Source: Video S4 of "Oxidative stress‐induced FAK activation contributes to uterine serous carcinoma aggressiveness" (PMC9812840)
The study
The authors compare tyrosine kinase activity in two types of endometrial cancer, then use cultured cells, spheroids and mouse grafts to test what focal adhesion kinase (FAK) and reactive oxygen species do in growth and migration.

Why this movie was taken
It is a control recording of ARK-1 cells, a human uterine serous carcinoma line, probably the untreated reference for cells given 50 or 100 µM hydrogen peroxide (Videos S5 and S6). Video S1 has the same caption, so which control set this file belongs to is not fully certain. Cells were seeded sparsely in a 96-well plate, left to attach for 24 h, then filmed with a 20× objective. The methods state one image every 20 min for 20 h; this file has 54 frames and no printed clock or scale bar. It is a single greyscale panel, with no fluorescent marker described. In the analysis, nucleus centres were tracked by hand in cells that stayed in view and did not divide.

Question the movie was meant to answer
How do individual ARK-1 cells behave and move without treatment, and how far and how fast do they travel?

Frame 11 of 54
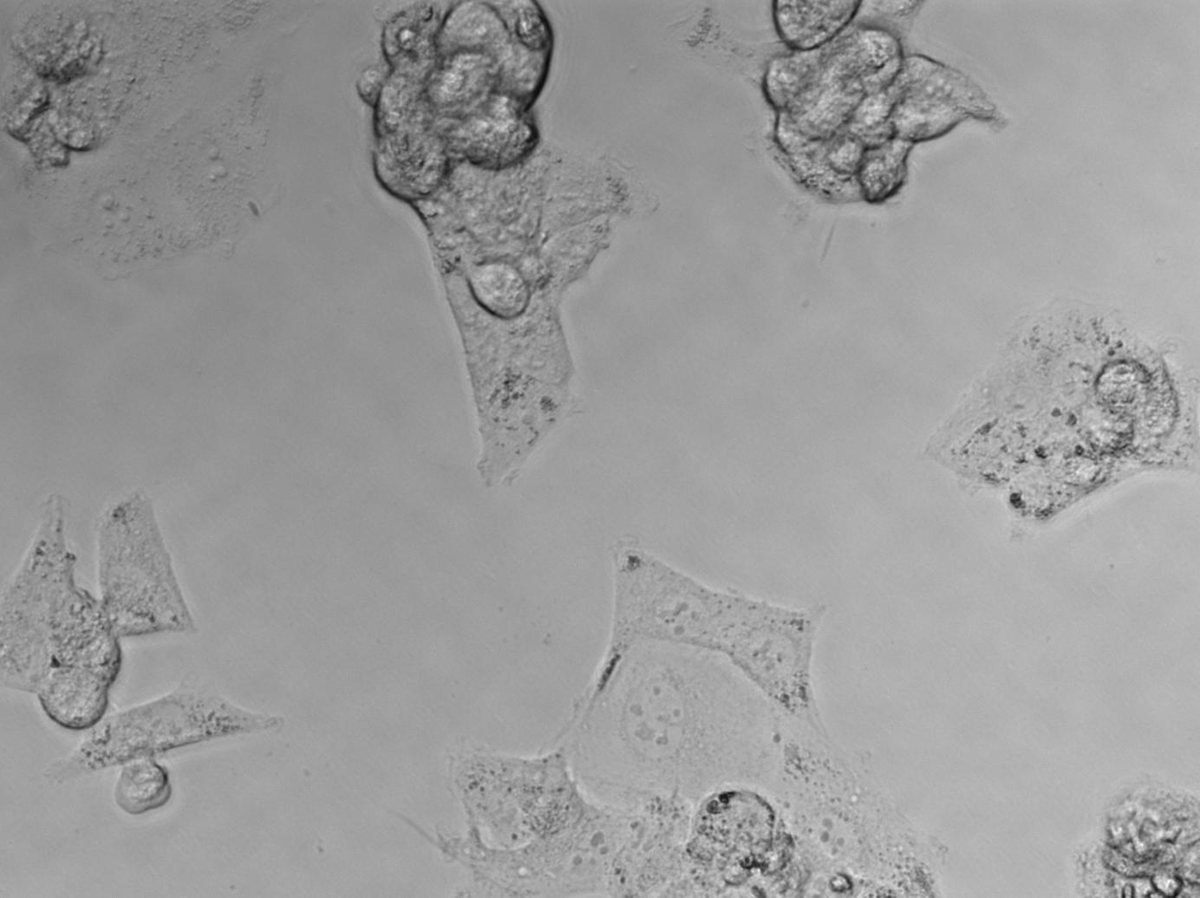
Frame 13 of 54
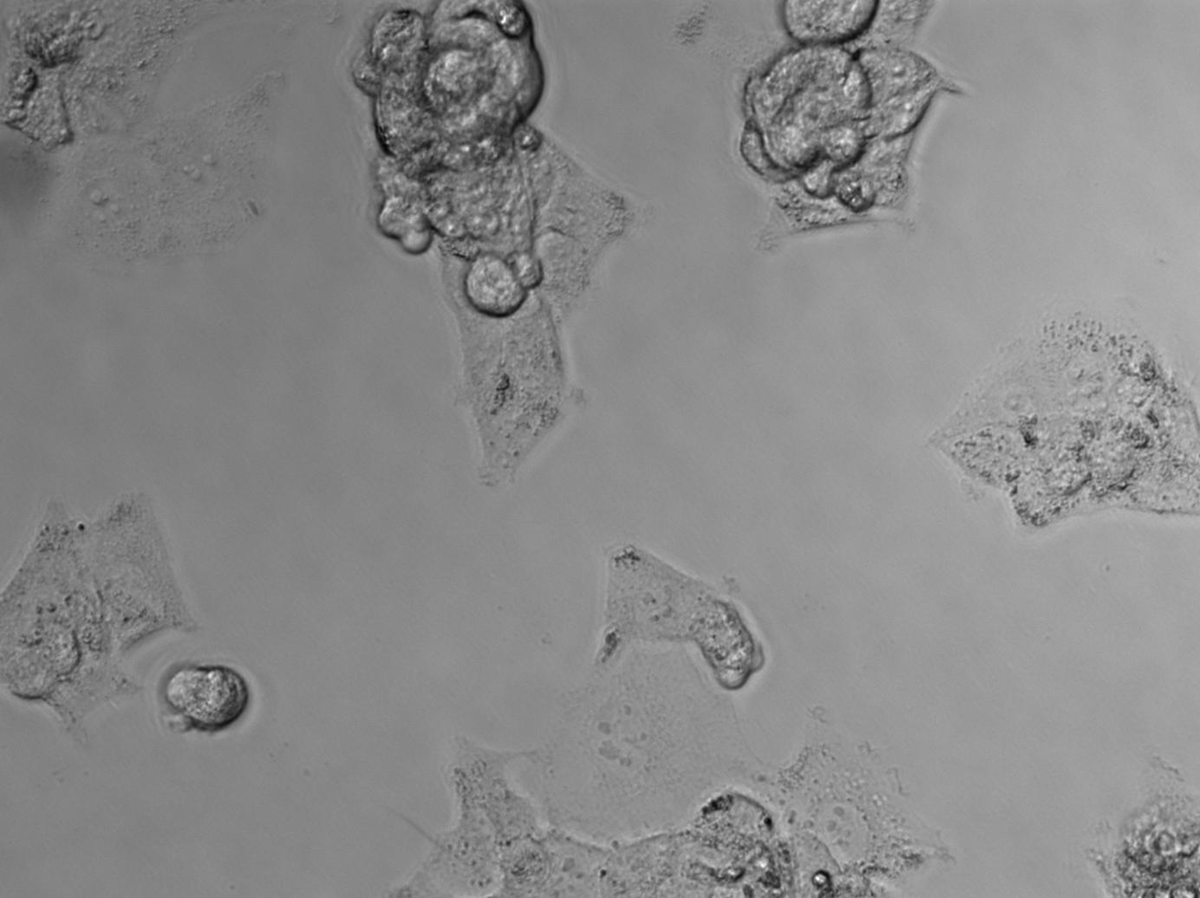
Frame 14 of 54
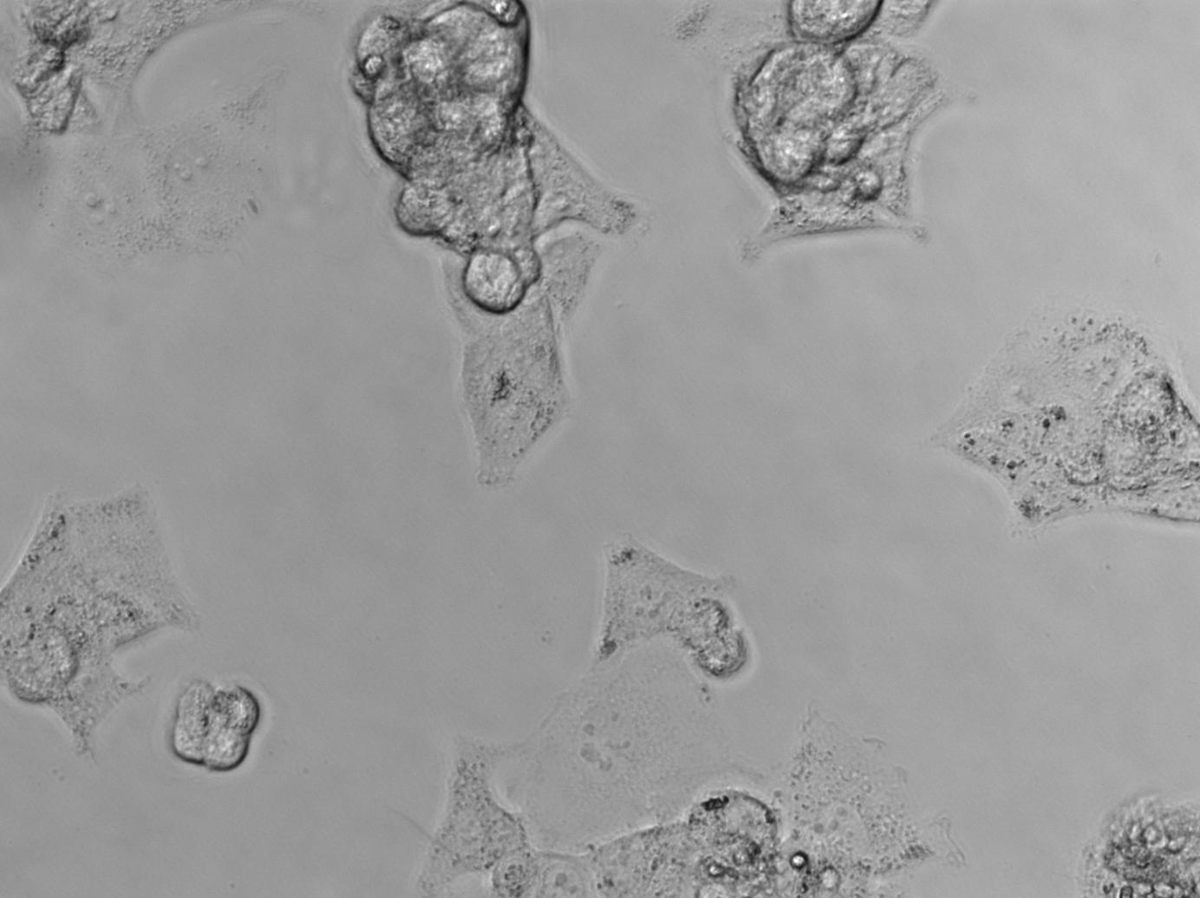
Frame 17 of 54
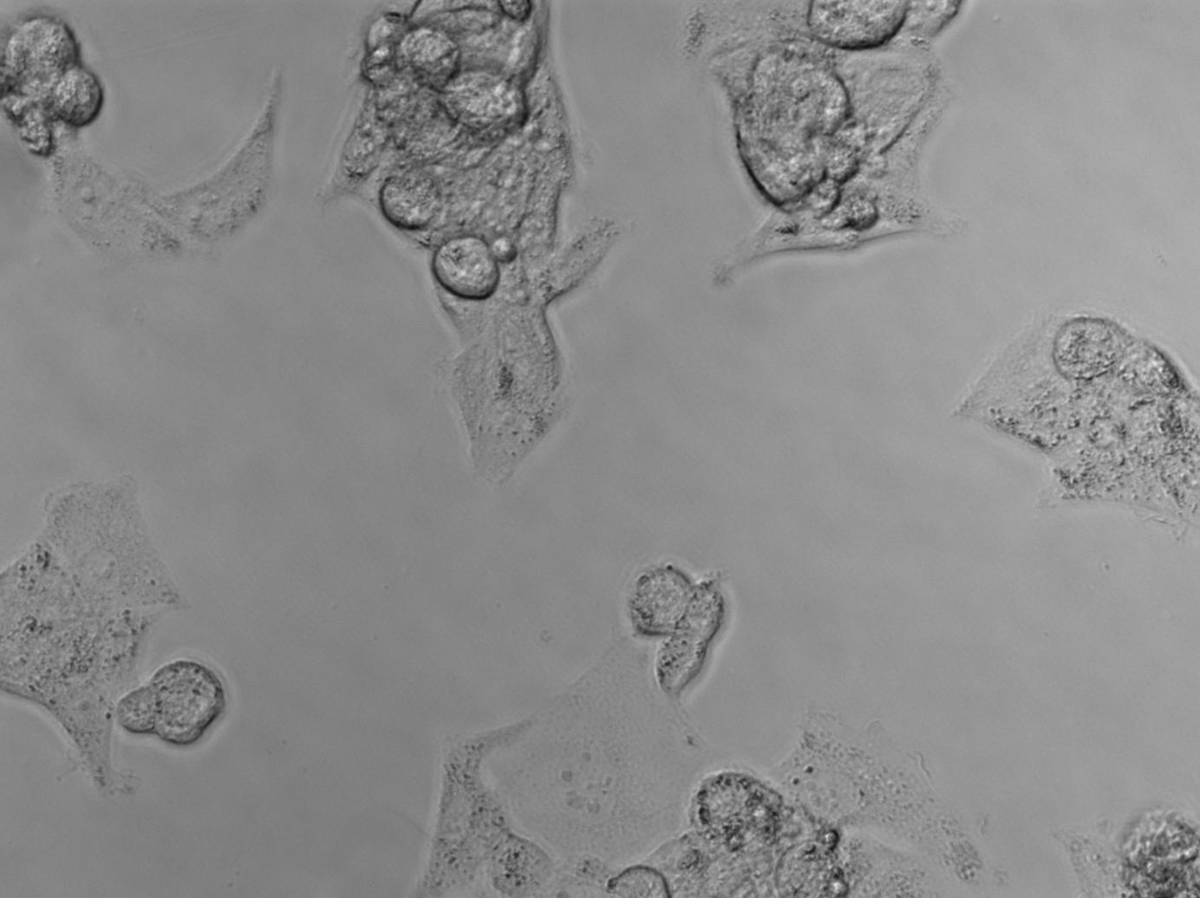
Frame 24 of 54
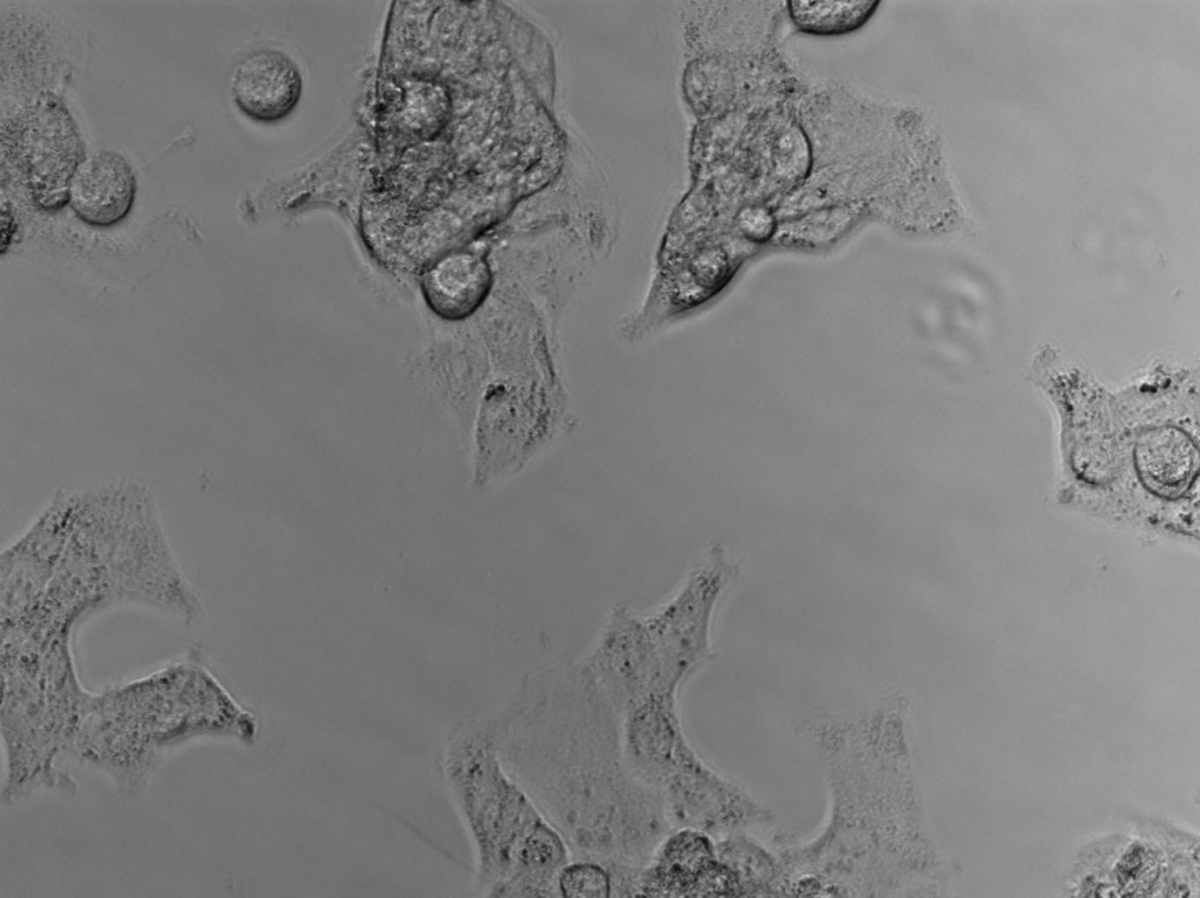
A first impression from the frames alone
Four-lobed rounded cell ending as one large and one small cell: possible multipolar or failed division. Seen: the cell rounds abruptly, is cut by crossing clefts into about four bulges at frame 14, merges to a bean shape, then becomes a large body with a small lobe. Both later spread, the small one with its own margin and an apparent nucleus. Known: serous carcinomas are usually TP53-mutant and chromosomally unstable, and multipolar mitoses with partial furrow regression occur in such cells. Inference: a tetrapolar attempt followed by regression would explain the crossing clefts and unequal products. Blebbing plus a pre-existing small neighbour, suggested by the earlier necked bulge, remains a strong alternative.

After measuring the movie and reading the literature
Four-lobed cell probably began as two bodies
In one event, a rounded cancer cell that briefly looks cut into four already had a smaller body attached before it rounded, so the unequal pair left afterwards does not require a failed four-way division.

Uterine serous carcinoma cells commonly make division errors (established knowledge), so a cell that looks cut in four deserves a check. The first reader suggested a four-way division that partly reversed, leaving unequal daughters. The needed test, chromatin or spindle labelling, does not exist for this movie, and the small body is lost from view at frames 13-16. What follows is about one event.

The lobed form is real. The cell is flat at frame 11, round at 12, lobed at 14, bean-shaped at 15-16, and one large body with a small lobe at 17. The four-part look is in one of six rounded frames. Its notches are 8.0, 5.8, 3.6 and 2.8 px; a smooth round cell has none above 3 px and two ordinary divisions have two deep notches each. So two clefts are clear in the outline, and the rest relies on internal shading.

The start of the story changes the reading. A smaller body sits on the lower edge from frame 1 and by frame 11 hangs from it by a narrow neck. At frame 12, before any cleft, two bodies are visible. One large and one small cell afterwards can therefore simply be what was there before, though continuity is not proven.

The large cell may well have been dividing: rounding, cleft and respreading follow the pace of an ordinary division in the same movie. Video S6, with 100 µM peroxide, holds one event showing that a four-lobed figure need not come from one cell: two flat neighbours at frame 4 round up and give three then four lobes at frames 7-8. Later, three spread cells are clear and a fourth is not resolved, so I do not claim four daughters there.

Some evidence goes the other way. At frame 14 the lobes are similar in size, the small body's visible size varies, and a possible third outline appears at frames 33-35. These fit a multipolar division too. I give a pair rounding together about 60%, multipolar division 17%, non-mitotic blebbing 18%, and a bleb or internalised cell leaving about 5%. No single-cell four-way division was seen in five other movies, but sampling was too coarse to count as absence.

The passages and figures read in the source paper report migration and exclude dividing cells from tracking. One-to-four division with labelled chromatin is already published in another carcinoma line, as are multipolar and unequal divisions elsewhere. Nothing new is shown here; interest is low.

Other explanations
(1) Multipolar mitosis of the large cell with partial furrow regression, ~17%. For: mitosis-like timing, lobes of similar size at frame 14, clefts gone by 16, possible third outline at 33-35. Against: a second body preceded rounding; four lobes in 1 frame; only 2 of 4 notches clearly above controls; no multinucleate product shown (one nucleus-like outline in the large product). 
(2) Non-mitotic rounding and blebbing of the pair, ~18%. For: ragged bleb-like body at frame 12, granular interior, no visible metaphase plate. A cluster in Video S2 changes lobes over frames 1-15, but is vacuolated and drug-treated. Against: abrupt rounding and respreading at ordinary division timing. 
(3) The small body is a bleb or an internalised cell leaving the large cell at frames 10-11, ~5%. For: crescent edge inside the large outline at frames 4-10. Against: simple overlap looks the same. 
(4) Imaging artefact, <1%: real edges move with the cell and neighbours are unaffected.

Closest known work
Nearest opened: PMC4773363, one SW1736 thyroid cancer cell with H2B-GFP dividing into four viable daughters, one later binucleate. Same: four-way form in a live carcinoma cell. Differs: chromatin and four daughters were seen there and are not here. 
PMC6721694 (passages): multipolar division, cytokinesis failure and cell fusion after heat stress in MGC-803 and MCF-7. 
PMC13325660 (passages): spontaneous multipolar mitosis with genomic evidence, including tetrapolar cases and cytokinesis failure. 
PMC9957731 (passages): unequal mitosis, multipolar endomitosis and small cells leaving large ones in high-grade serous carcinoma organoids; closest tumour type. 
PMC2289843 (opened; only methods and reference passages returned) and PMC3208627 (not opened, abstract): multipolar segregation; p53 loss raises multipolar mitosis. 
Left as new: nothing shown. At most the cell line (ARK-1), if multipolarity were proven; no ARK-1 paper on it appeared in five searches.

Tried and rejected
Lobe count by outline: only partly informative, as the mask follows the halo. Segmentation at frame 11 merged the pair and was not used; the mask for control frame 23 was visibly poor and not used. Volume accounting from lobe diameters was dropped because lobes overlap. A firm daughter count after frame 20 failed because neighbours join. Video S2 cluster as an interphase control: too vacuolated to be fair. The S6 event as a proof of two two-way divisions: checked in a check and narrowed, since only three spread cells are clear.

